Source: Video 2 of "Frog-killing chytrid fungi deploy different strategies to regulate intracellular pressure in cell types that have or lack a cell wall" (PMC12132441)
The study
The authors use live imaging, osmotic perturbation and inhibitors to ask how the frog-killing chytrid Batrachochytrium dendrobatidis (strain JEL423) handles intracellular pressure in its two cell types: zoospores, which lack a cell wall, and sporangia, which have one.

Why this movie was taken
It is the long-term sorbitol experiment on sporangia, grown for 48 h in 1% tryptone. Sorbitol raises the osmolarity outside the cell. Cell walls are stained (calcofluor white with Evans Blue counterstain, imaged in a far-red channel) and shown dark on a light background. Three panels show different cells, left to right: medium alone (control), 300 mM sorbitol, 500 mM sorbitol. Widefield, 40x air objective, middle plane of the cells. 25 frames, one every 5 min; printed clock 00:00 to 120:00 (min:s). The first frame is before addition; the second counts as 5 min after it. Treatment labels appear under the clock after addition. Scale bars 20 µm.

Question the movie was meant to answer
Does the cross-sectional area of walled sporangia change during two hours in each medium, and if so, how and when?

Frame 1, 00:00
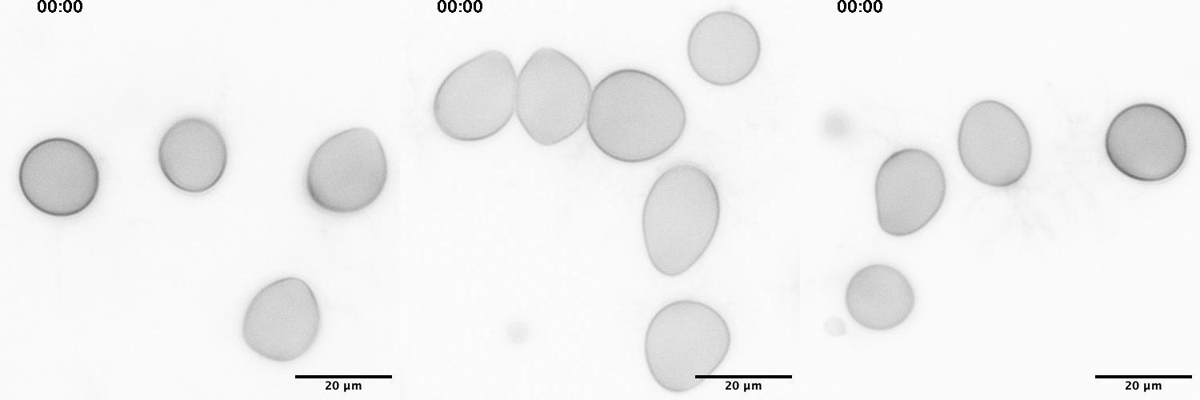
Each of these chytrid sporangia is a walled growth chamber. In the known life cycle, a swimming zoospore encysts, builds a chitin-containing wall, anchors itself with rhizoids, and enlarges through rounds of nuclear division before its cytoplasm is cleaved into new zoospores. In walled fungi generally, solutes concentrated in the cytoplasm draw in water, and the membrane presses on the wall until wall tension balances that pressure, called turgor. Calcofluor white binds wall polysaccharides such as chitin, so the stained rim reports how far the wall is stretched but doesn't show the plasma membrane directly.

Sorbitol will reduce the water gradient or reverse it. An elastic wall should then relax inward as water leaves, and area could return if the cell accumulates solutes. If the membrane pulled away from a stiff wall instead, this stain could miss it.

Before any addition, sporangia in all three groups look inflated: their walls are smooth and mostly convex, about 14 to 23 µm across, with no wrinkles or collapse. This fits turgor but doesn't prove it, since a rigid wall can hold shape unaided. Some are round, others egg-shaped, and one in the future 500 mM group has a slight side indentation, so each cell is best compared with its own starting area. Faint threads near that group are probably rhizoids.

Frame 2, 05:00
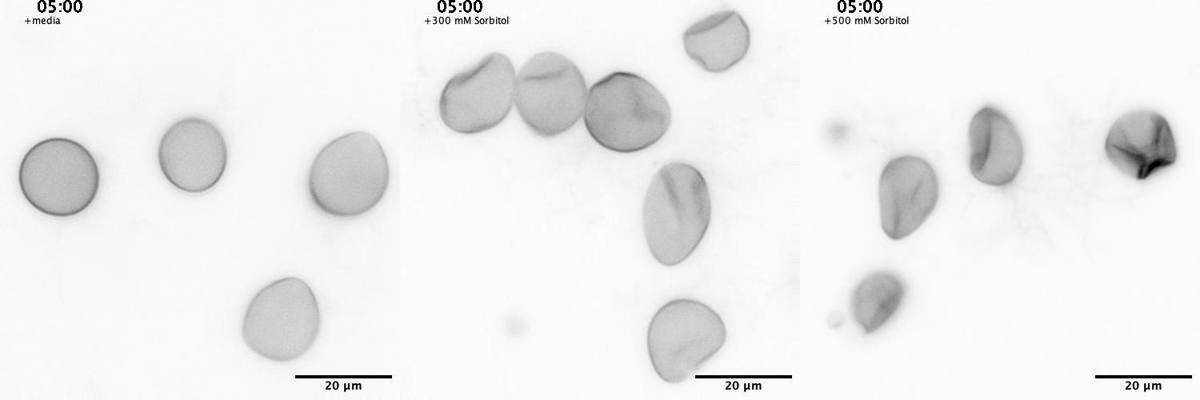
Within five minutes of sorbitol addition, the sporangia have probably lost water by osmosis, and their walls have buckled inward. Every cell in 300 mM now has a dent or crease, with outlines at about 75-85% of their starting area; those in 500 mM are generally smaller, about 65-80%, and more deformed, one crumpled into several sharp folds. Control sporangia stay smooth and within about 1% of their starting area, so adding liquid alone doesn't explain the collapse.

The earlier expectation of smooth elastic relaxation was incomplete: the wall behaves as a thin, bendable shell, folding once its contents no longer support it. This also weakens the idea that a rigid wall holds the shape unaided. Because sorbitol can probably pass through the wall, the shrinking protoplast is likely pulling the wall in with it (cytorrhysis). It need not stay attached everywhere: in the study's companion movie, a membrane dye shows the membrane leaving the wall in local pockets after sorbitol, even where the wall stays round. Such gaps would go unseen here, so the wall outline may overstate protoplast volume. The dark creases probably reflect overlapping wall rather than new synthesis. Folding also makes outline area an imperfect guide to volume loss, and five-minute sampling misses the onset.

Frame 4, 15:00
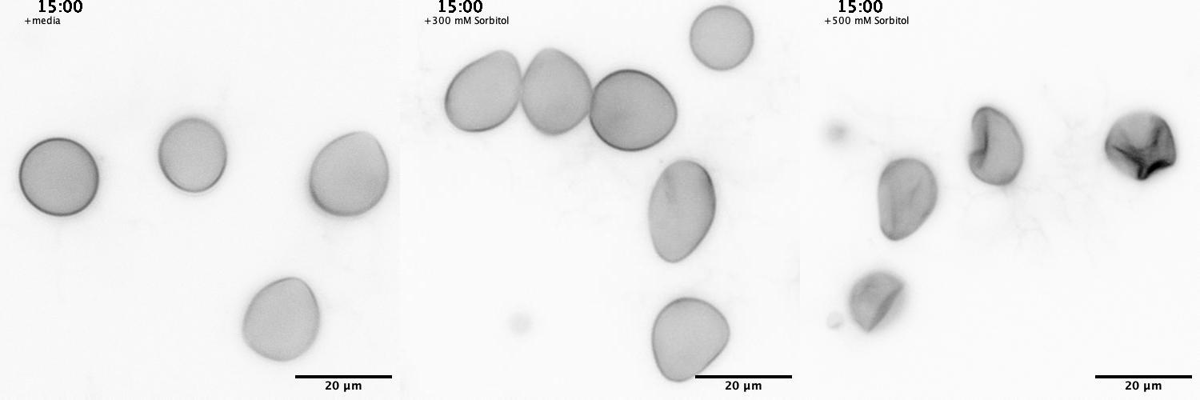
Sporangia in 300 mM are refilling while still in sorbitol, so water is probably returning and pushing the folded walls back out. They recover at different times: the three touching cells lose most of their creases by 10 min, whereas the small separate cell stays dented then and is round by 15 min. The elongated cell keeps a faint crease, and the lowest cell's dent has nearly flattened.

Such recovery needs the cell's internal solute content to rise, by making or importing osmolytes or by slow sorbitol entry; the wall stain can't separate these. In yeast, glycerol accumulation does this job (PMC9428294), but its role here is a guess. A smooth wall shows that folds have opened, not that volume is restored: the small cell is round again yet about 11% narrower than before sorbitol. Its wall must therefore have contracted as well as buckled, so the predicted elastic relaxation did occur.

Cells in 500 mM remain collapsed, and the lowest one folds more sharply by 10 min, so any compensation there is too small or slower. Controls hold steady. The vanishing creases support overlapping wall rather than new synthesis, although the unfolded walls stay more strongly stained than before, probably from wall contraction plus continuing dye binding.

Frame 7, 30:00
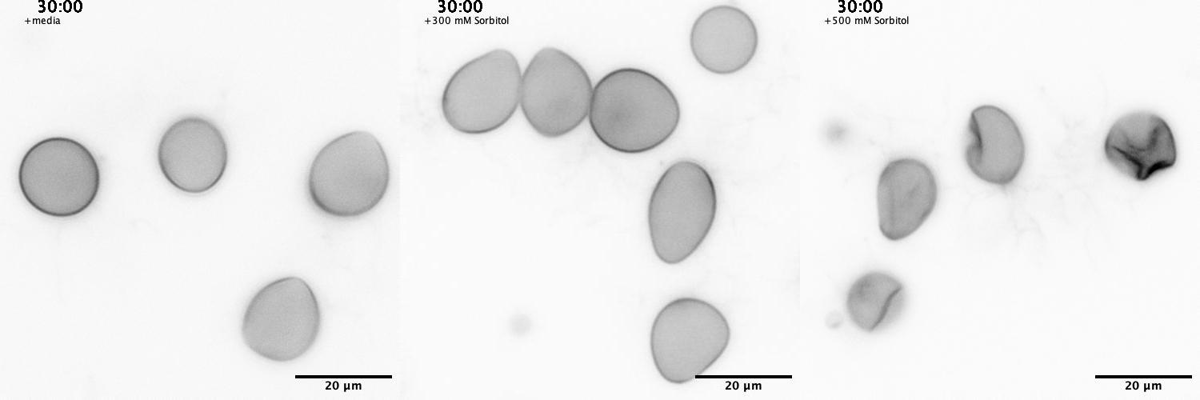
Sporangia in 300 mM have moved from unfolding to reinflation: the elongated cell loses its last crease by 20 min, and the small separate cell, already round at 15 min, keeps widening by roughly 5% in diameter. The cell at the end of the touching trio widens by only 2–3%. A smooth wall that still expands is probably being stretched again, suggesting that turgor is being rebuilt as water follows newly gained solutes. Growth seems less likely, since controls barely change, but a dent relaxing above or below the focal plane could also widen the outline.

In 500 mM, compensation now looks slow rather than absent. By 30 min the notched cell's long infolding has shortened as its body fills slightly, the neighbouring cell's creases fade, and the lowest cell's fold has narrowed. The most crumpled cell hardly changes; perhaps its sharp folds need more pressure to open, or it has regained less water.

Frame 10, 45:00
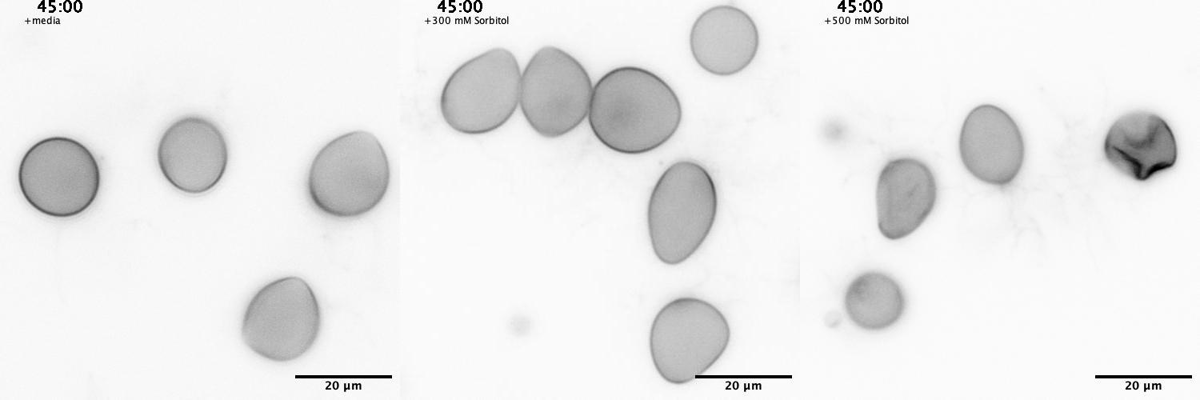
Two sporangia in 500 mM sorbitol now complete their unfolding, so compensation can overcome even this stronger challenge, about 25-30 min later than in most 300 mM cells. The notched cell's infolding shrinks to a shallow dimple by 35 min and is gone by 40; the lowest cell's fold shortens, then disappears between 40 and 45. Solute gain and water entry are probably gradual, but a buckled shell can pop outward once internal pressure passes a threshold, which may explain the quick final step.

Both outlines grow by a few percent, but the lowest cell's fold lay across its face, so area underreports that recovery.

The flat-sided neighbour keeps faint creases and the same outline. The most crumpled cell starts to rearrange: its steep crease on one flank relaxes into a shallow arc, and that flank rounds outward, while the two sharp folds opposite stay closed. It may therefore be regaining some water too, far behind its neighbours. Since all four share one medium, wall stiffness, fold geometry or osmolyte capacity probably differs between cells. The 300 mM cells widen only marginally, suggesting they are nearing a new balance, while controls stay steady.

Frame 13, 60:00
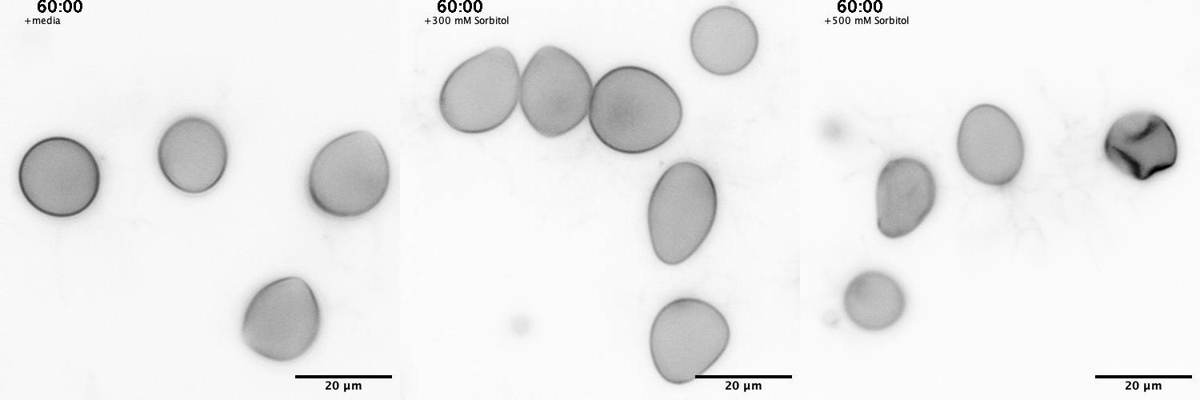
The two unfolded sporangia in 500 mM sorbitol are now reinflating, repeating the order seen earlier in 300 mM: creases vanish first, then the smooth wall expands. Both gain roughly 3% in diameter, so water is probably still following slowly accumulating solutes, with wall tension perhaps returning. By 60 min their outlines reach about 85-90% of their starting area.

The other two cells remain buckled. The flat-sided one keeps its creases, though they are fainter, and its outline stays near 78% of the original. In the most crumpled cell, the broad arc left by the flank crease tightens into one sharper, darker fold from 50 min, while the flank below it stays smooth and convex. Its buckles are probably merging into fewer, deeper ones as part of the wall is pushed back out, though a passive shift between folded shapes or a small focus change could contribute. Its overall outline changes little, so the refilling is still slight.

Sporangia in 300 mM change by no more than about 1–2%, consistent with a near plateau, and controls widen by less than 1%, arguing against rapid general growth or swelling.

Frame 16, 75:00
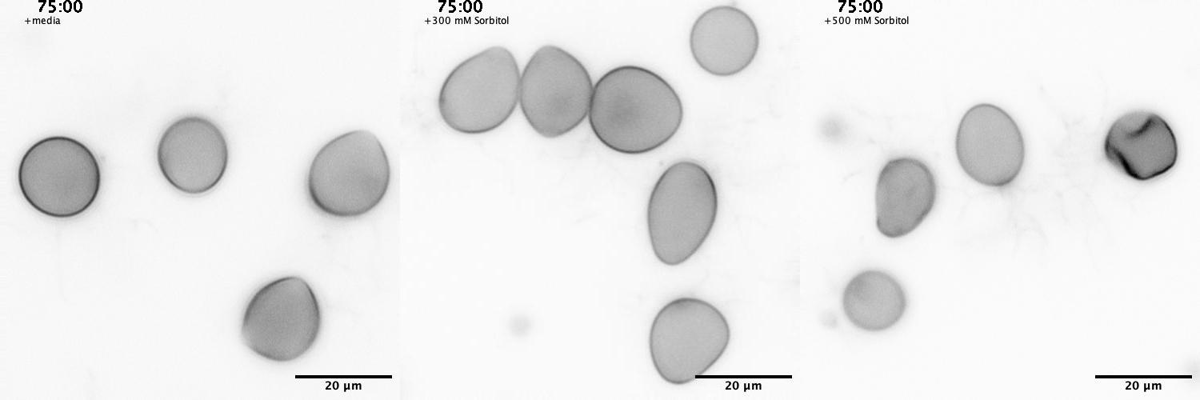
The most crumpled sporangium in 500 mM sorbitol now unfolds at its margin, so it is probably regaining water about half an hour behind its two recovered neighbours. Its lower wall, sharply indented at 60 min, straightens by 70 min and is gently convex by 75, while the pinch where two folds met at that edge opens. The upper crease and a dark fold along one flank remain, so recovery is partial. This extends the change begun on its other flank at 35-50 min. Folds opening one at a time fit a shell with several buckles, each probably needing a different pressure to open, though a passive shift between folded shapes isn't excluded.

The flat-sided sporangium keeps faint creases, and its outline remains stalled. The two reinflated cells widen by no more than about 2%, suggesting that they too are approaching a plateau. Sporangia in 300 mM and controls hold steady.

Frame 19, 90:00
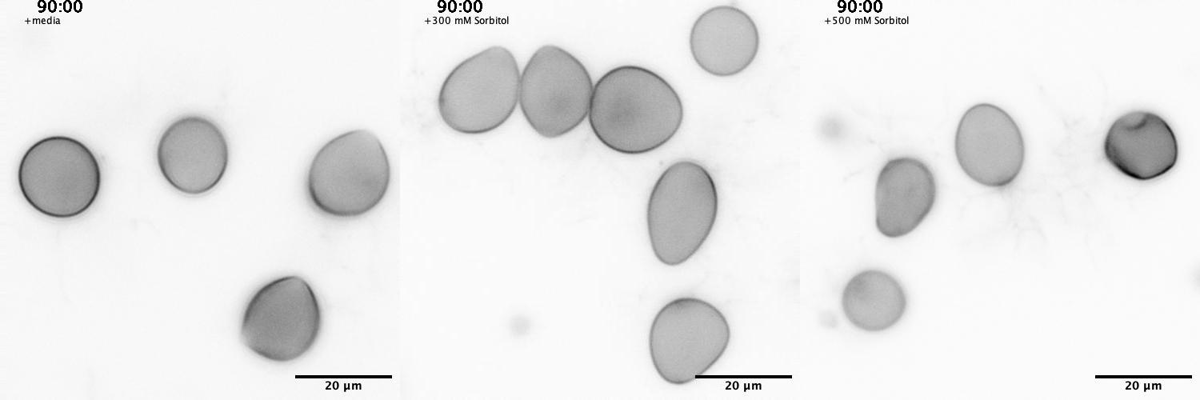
The most crumpled sporangium in 500 mM sorbitol keeps recovering, probably because rising internal solute is still drawing water in and pushing its wall outward. Its folds open in sequence: the broad flank fold that cut into the cell at 75 min narrows and shifts toward the edge by 80-85 min, and by 90 min only a dark band remains along that rounded margin. The upper dent becomes smaller and shallower but persists. This steady progress favours refilling over passive switching between folded shapes. Its overall width barely changes, so outline area again misses much of the recovery.

The flat-sided sporangium may no longer be fully stalled: its creases fade and its lower corner rounds slightly, but one side stays concave. Since one cell in this group was indented before sorbitol, some of that concavity could be its native shape.

The two reinflated neighbours, the 300 mM sporangia and the controls hold nearly constant, consistent with a new water balance. Constant area doesn't show that turgor has returned to its original value.

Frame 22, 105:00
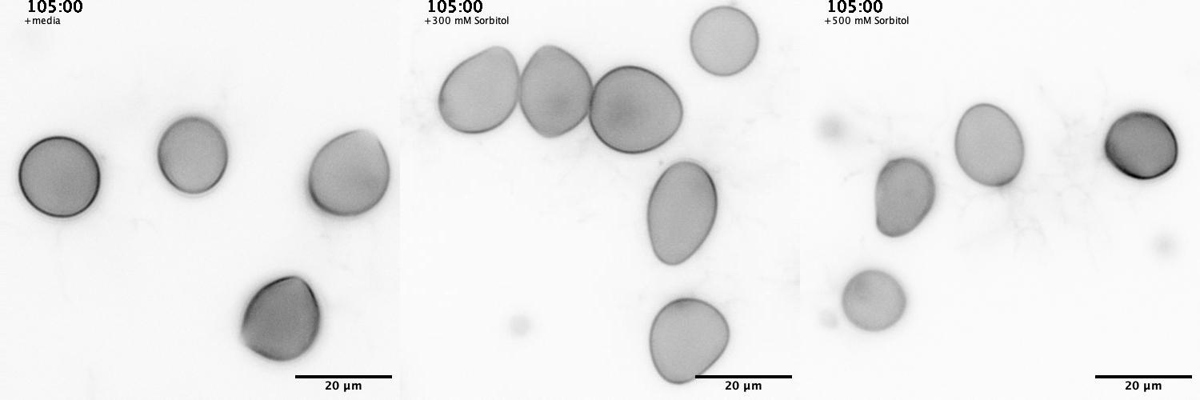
The most crumpled sporangium in 500 mM sorbitol has finished unfolding, the third there to regain a smooth, convex wall, about an hour after the first two. Its last upper dent, still open at 90 min, is gone by 95, leaving dark bands along the margin that thin into a more even rim by 105. Slow shrinkage of the dent followed by loss within one interval fits internal pressure rising until the last buckle gives way, and makes cell failure unlikely. Its outline hardly widens, so it has regained a convex shape but not clearly stretched its wall again as its neighbours did.

The flat-sided sporangium is also losing its last folds: its creases fade almost completely, and its slightly concave side becomes nearly straight, much as it was before sorbitol. The added concavity was therefore probably caused by sorbitol, while the straight side is native. Its outline still stays near 79% of the original, so unfolding hasn't brought expansion.

Reinflated cells in both sorbitol groups hold steady, as do controls. Wall stain keeps rising in the controls without matching growth, and one is now about three times as dark as at the start, so stain intensity shouldn't be read as volume.

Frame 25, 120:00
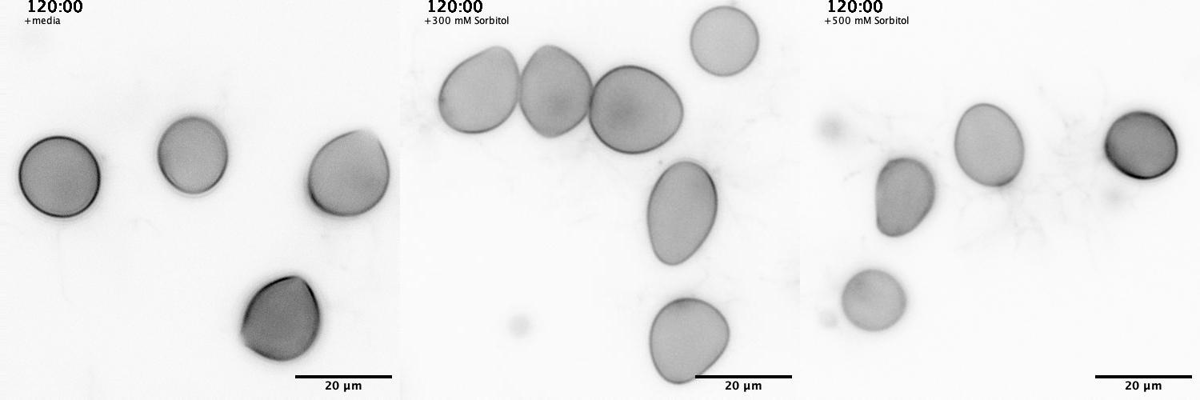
Sporangia in all three groups have settled into a near-steady water balance, with no outline changing by more than about 1% in diameter in the last 15 minutes. In 500 mM sorbitol, the formerly most crumpled cell stays convex, so its unfolding was lasting, but it scarcely widens. The flat-sided cell is free of creases and has its original, nearly straight side, yet its outline stays near 79% of the starting area.

Over two hours, these walled cells lost volume within five minutes and recovered over tens of minutes, more slowly and less uniformly at the higher dose. Fast water loss followed by slower solute gain probably explains this, but the movie identifies neither the solute nor the final turgor. Controls end about 3-8% larger in area, perhaps through slow growth, although stronger staining could widen the apparent rim a little.

All controls now stain more strongly than at the start, most by nearly twofold and one by about 3.5-fold. That cell's rim is dark except at two pale, pointed corners, most clearly one of them. These may be discharge papillae, the exit sites for zoospores (PMC3401113), where the wall differs locally; no release is seen. Greater dye binding or wall remodelling could explain the darkening.

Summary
Each sporangium behaves as an osmotically inflated protoplast inside a thin, flexible wall. Before treatment the walls are smooth and mostly convex. Within 5 min of adding sorbitol, cells shrink and their walls buckle, probably because water leaves and the protoplast pulls the wall inward. Controls stay smooth, so the osmotic challenge is responsible. The wall also contracts elastically: cells that have just unfolded are smooth but still smaller than before.

Recovery happens with sorbitol still present. At 300 mM most creases are gone by 15 min and the last by 20 min; outlines widen until about 30-60 min, then nearly plateau. At 500 mM, two sporangia unfold by 40-45 min and widen by about 3% in diameter by 60 min. The most crumpled one begins to rearrange at 35-50 min, opens its remaining folds in sequence from about 65 min and is convex by 95 min. The fourth slowly loses its creases by about 105 min. Unfolding comes first and wall expansion second, except that these last two cells scarcely widen. Rapid water loss followed by gradual solute gain probably explains this, but neither solutes nor pressure were measured.

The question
Yes: area falls within 5 min in both sorbitol doses, to about 75-85% of the start at 300 mM and 65-80% at 500 mM, then partly recovers. By 120 min the 300 mM cells are at about 86-94%. At 500 mM, two cells reach about 92-94%, and the other two remain near 80%. Controls drift upward by about 3-8%, so the shortfall relative to them is slightly larger. The higher dose delays recovery and makes it more variable.

The movie answers direction and timing clearly (compare 00:00, 05:00, 15:00, 60:00 and 120:00), but magnitude only partly. There are four or five cells per group, touching or blurred cells are hard to outline, folding hides volume loss, and 5-min sampling misses the onset. The wall stain also misses the membrane, which leaves the wall in local pockets in the study's companion membrane-dye movie, so wall area isn't protoplast volume. Regained area suggests turgor regulation but doesn't demonstrate it.

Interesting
1. Neighbouring sporangia at 500 mM recover about an hour apart, or incompletely. Developmental stage, wall stiffness or osmolyte capacity could differ. The variation is clear; its cause is a guess. In yeast too, recovery is much slower after severe than moderate shock (PMC3835318). Tracking many staged cells with nuclear and membrane markers, plus wall indentation, could separate these.

2. Recovered cells plateau below their starting size, and two at 500 mM unfold completely yet stay near 80%. They may restore only part of their turgor, or restore it fully within a wall that has stiffened or been remodelled. The shortfall is fairly certain, its meaning is not. Pressure measurements at plateau, and a washout of sorbitol, would help: overshoot beyond the original size would indicate retained solutes, while limited swelling despite them would suggest a stiffer wall.

3. Wall stain rises in every control, nearly twofold in most over two hours, but about 3.5-fold in one, which stays pale at two pointed corners. Continuing dye uptake could explain the shared rise. The extra darkening could mark wall maturation, with discharge papillae forming before zoospore release. I'm confident of the darkening but unsure of the papillae. Longer imaging to release, with nuclear and membrane dyes, would test this; unstained or pulse-stained controls would check dye accumulation.

